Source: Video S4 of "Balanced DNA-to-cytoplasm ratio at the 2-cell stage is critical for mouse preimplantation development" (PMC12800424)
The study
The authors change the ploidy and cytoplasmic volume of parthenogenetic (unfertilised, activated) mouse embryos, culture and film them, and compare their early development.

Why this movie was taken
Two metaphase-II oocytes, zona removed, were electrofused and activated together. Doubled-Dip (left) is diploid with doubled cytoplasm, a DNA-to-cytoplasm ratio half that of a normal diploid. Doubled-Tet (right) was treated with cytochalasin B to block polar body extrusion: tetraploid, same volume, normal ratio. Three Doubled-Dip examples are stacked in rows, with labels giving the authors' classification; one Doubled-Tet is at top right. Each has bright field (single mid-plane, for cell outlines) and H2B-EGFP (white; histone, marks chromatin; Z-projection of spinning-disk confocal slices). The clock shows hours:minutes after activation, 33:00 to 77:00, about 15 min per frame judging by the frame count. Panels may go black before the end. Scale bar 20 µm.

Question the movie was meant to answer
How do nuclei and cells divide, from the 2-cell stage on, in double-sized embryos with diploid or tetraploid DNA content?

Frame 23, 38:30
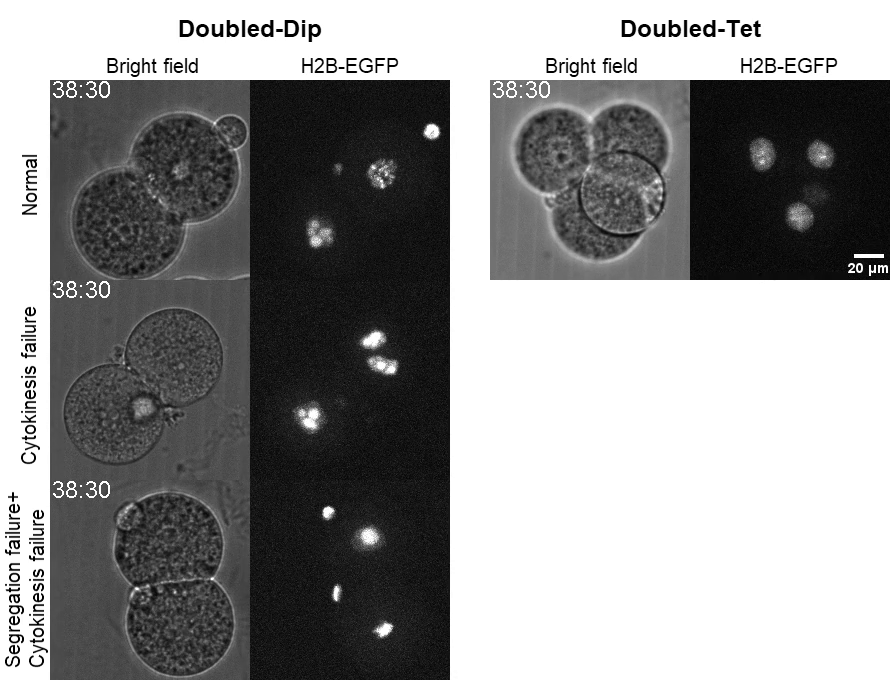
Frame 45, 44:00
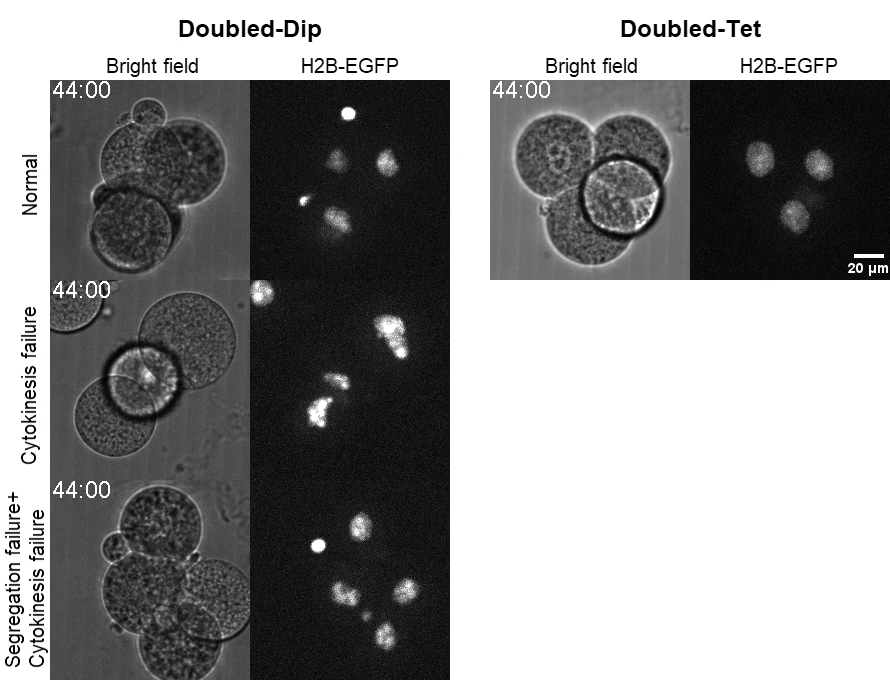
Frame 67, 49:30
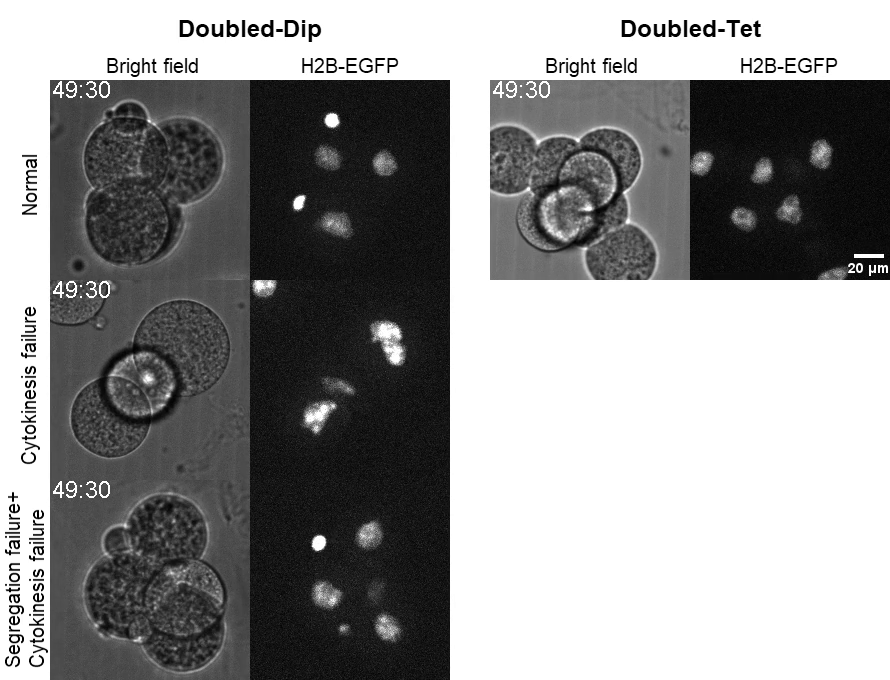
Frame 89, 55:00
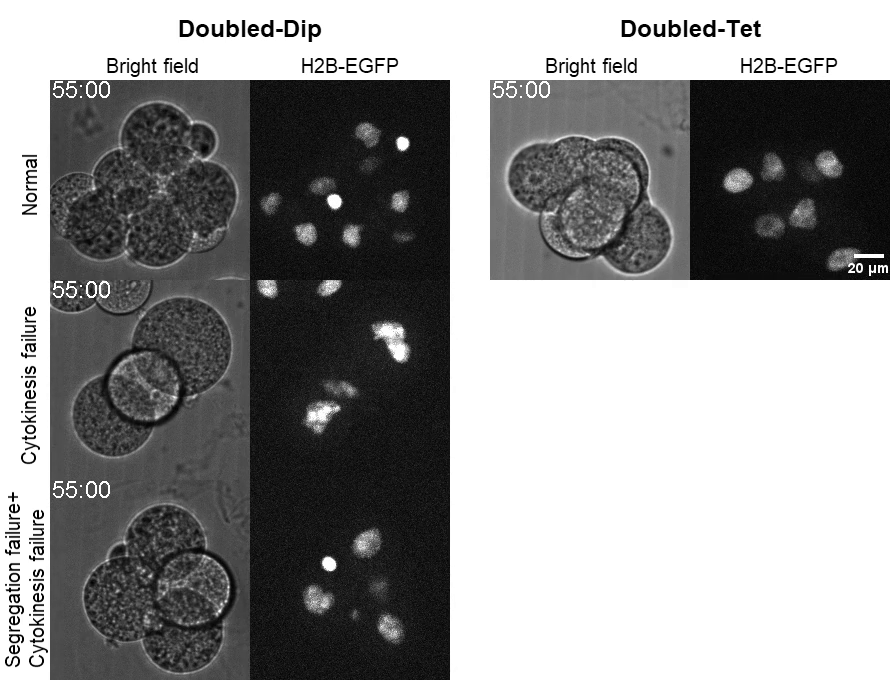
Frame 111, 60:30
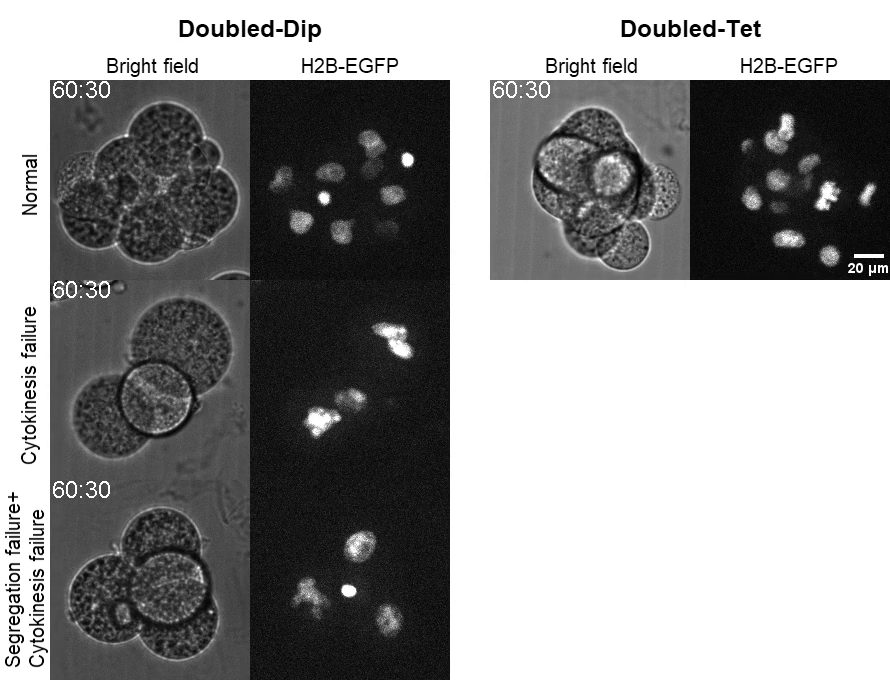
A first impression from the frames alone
Failed cytokinesis nominally restores the tetraploid DNA-to-cytoplasm ratio, yet the cell never divides again. Seen: chromatin separates by 36:15 without a furrow, and both sets stay in a cell still about as large as a two-cell Doubled-Tet blastomere. The cell shows no further mitosis through 72:45, about 36 h. Inference: if both sets are complete, its nominal DNA per cytoplasm equals that of the two-cell Doubled-Tet blastomeres, which redivided in about 12-13 h. Established: mouse embryos made tetraploid by blocking or reversing cleavage can keep dividing to blastocyst. Extra DNA or binucleation alone therefore should not stop it. This is an accidental rescue test that fails, and it points to damage, missegregation or an earlier missed requirement rather than current ratio.

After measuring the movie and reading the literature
Cell that doubled its DNA stayed arrested
In one double-sized mouse embryo a single cell split its chromosomes but not its cytoplasm and then did not divide again for 36 hours, an outcome the authors themselves show and count (about three of four such cells arrested, none divided normally).

The event is real, and the paper already shows and counts it. In the middle double-sized diploid embryo, one of one binucleate cell followed here stayed undivided for 36 hours. Its chromosomes condense at 34:30, stay scattered until 36:00 and separate by 36:15 with no furrow. Chromatin area fell to 0.37 and 0.49 within two frames in that mitosis and never below 0.89 after frame 40. A daughter of the sister cell enters a visible, failed mitosis from 64:45 in the same panel, so a similar event should not have escaped.

The reader's 'accidental rescue' is only partly right. The cell's volume is about 0.8 of the better-fitted two-cell tetraploid blastomere, so the nominal ratio is roughly that of a two-cell control. But those controls divide at 34:15-35:15; the 12-13 h cycle belongs to their smaller daughters, against which the binucleate cell is 1.3-1.6 times too large. Failed cytokinesis keeps two sisters' DNA and two sisters' cytoplasm together, so the ratio remains half of normal for that stage, as the authors say for haploids. The DNA itself cannot be measured: the signal is saturated.

Fig. 4E appears to show this same cell, and Fig. 4F gives the fate of four: about three arrested in interphase, one failing segregation and cytokinesis, none normal. The text states that doubled ploidy did not improve the next mitosis. Fig. S4B shows two fixed arrested embryos, each with a large binucleate cell. Fused two-cell haploids, diploid but at half ratio, also develop poorly (Fig. S1F, n=28). In the one other movie long enough, a cell that separated its chromatin without dividing stayed undivided for about 27 h.

The cause is untested in this cell. An earlier shortfall at the two-cell stage fits best and is the authors' view, since lowering the ratio late in that stage is harmless (Fig. 6D). Against any simple rule, about three of five haploid cells with the same failure went on normally (Fig. 2E), and the other cells in this embryo also failed or arrested, so a sick embryo is possible. The mitosis was long, about 105 min, at the top of the plotted range (Fig. S4D), which keeps missegregation open. DNA damage was rarely seen in two-cell haploids but not tested here. Tetraploidy itself is not the obstacle (PMC4354145).

What remains is a difference between models (3/5 versus 0/4, p = 0.17), too small to claim. Low score.

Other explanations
(1) Missegregation or a damaging, long mitosis, about 0.2. For: scattered chromosomes, about 105 min from condensation to anaphase, at the top of the Doubled-Dip range plotted in Fig. S4D (three cells near 105 min), lobed nuclei. Against: two compact masses; all chromatin remains in one cytoplasm. Untested.
(2) DNA damage or p53-type arrest, about 0.1. Against: gammaH2AX foci rare in Hap two-cell G2; untested after failed cytokinesis or in Doubled-Dip.
(3) Generally sick, handled or imaged embryo, about 0.1. For: the other cells of this embryo also fail or arrest, and the sister carries an odd bright inclusion. Against: 19 of 19 Doubled-Tet reach blastocyst, although that count is from culture and cytochalasin differs.
(4) Tetraploidy or binucleation alone, about 0.03. Against: two-cell-fused tetraploids reach blastocyst almost always (Fig. 6D control 1, n=52; PMC4354145).
(5) Mitosis missed between frames, about 0.02; other mitoses last several frames. Endoreplication cannot be tested.

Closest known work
PMC12800424 (opened; the source) is nearest: same cell, same fate, counted, same conclusion; nothing of the finding is left as new. PMC4354145 (opened): fertilised two-cell embryos electrofused to tetraploid reach blastocyst, p53-dependent loss at E5.5-7.5; differs in normal starting ratio and post-implantation timing. PMC6284596 (opened, passages): normal-sized parthenogenetic mouse embryos made tetraploid by cytokinesis block, kept to E4.5; differs in normal ratio and drug-induced block. PMC4505553 (abstract only): cytokinesis failure and p21 in mouse skin fibroblasts; different cells.

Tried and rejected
H2B intensity as DNA measure: saturated. Hough circles: unreliable, replaced by radial fits; one Tet cell still fits poorly. Area decline at 54-56 h as mitotic entry: rejected, at most 0.89 per two frames, nuclei stay lobed, neighbour enters crop and focus changes. Hap movie as replicate: too short. Hap versus Doubled-Dip difference: p = 0.17. mmc7 area trace: own second mitosis gives only 0.77, lowest after frame 30 is 0.97, so a weaker detector there, supported by eye. The reader's proposed test of fusing two-cell blastomeres would not change the ratio, since fusion doubles both DNA and cytoplasm.

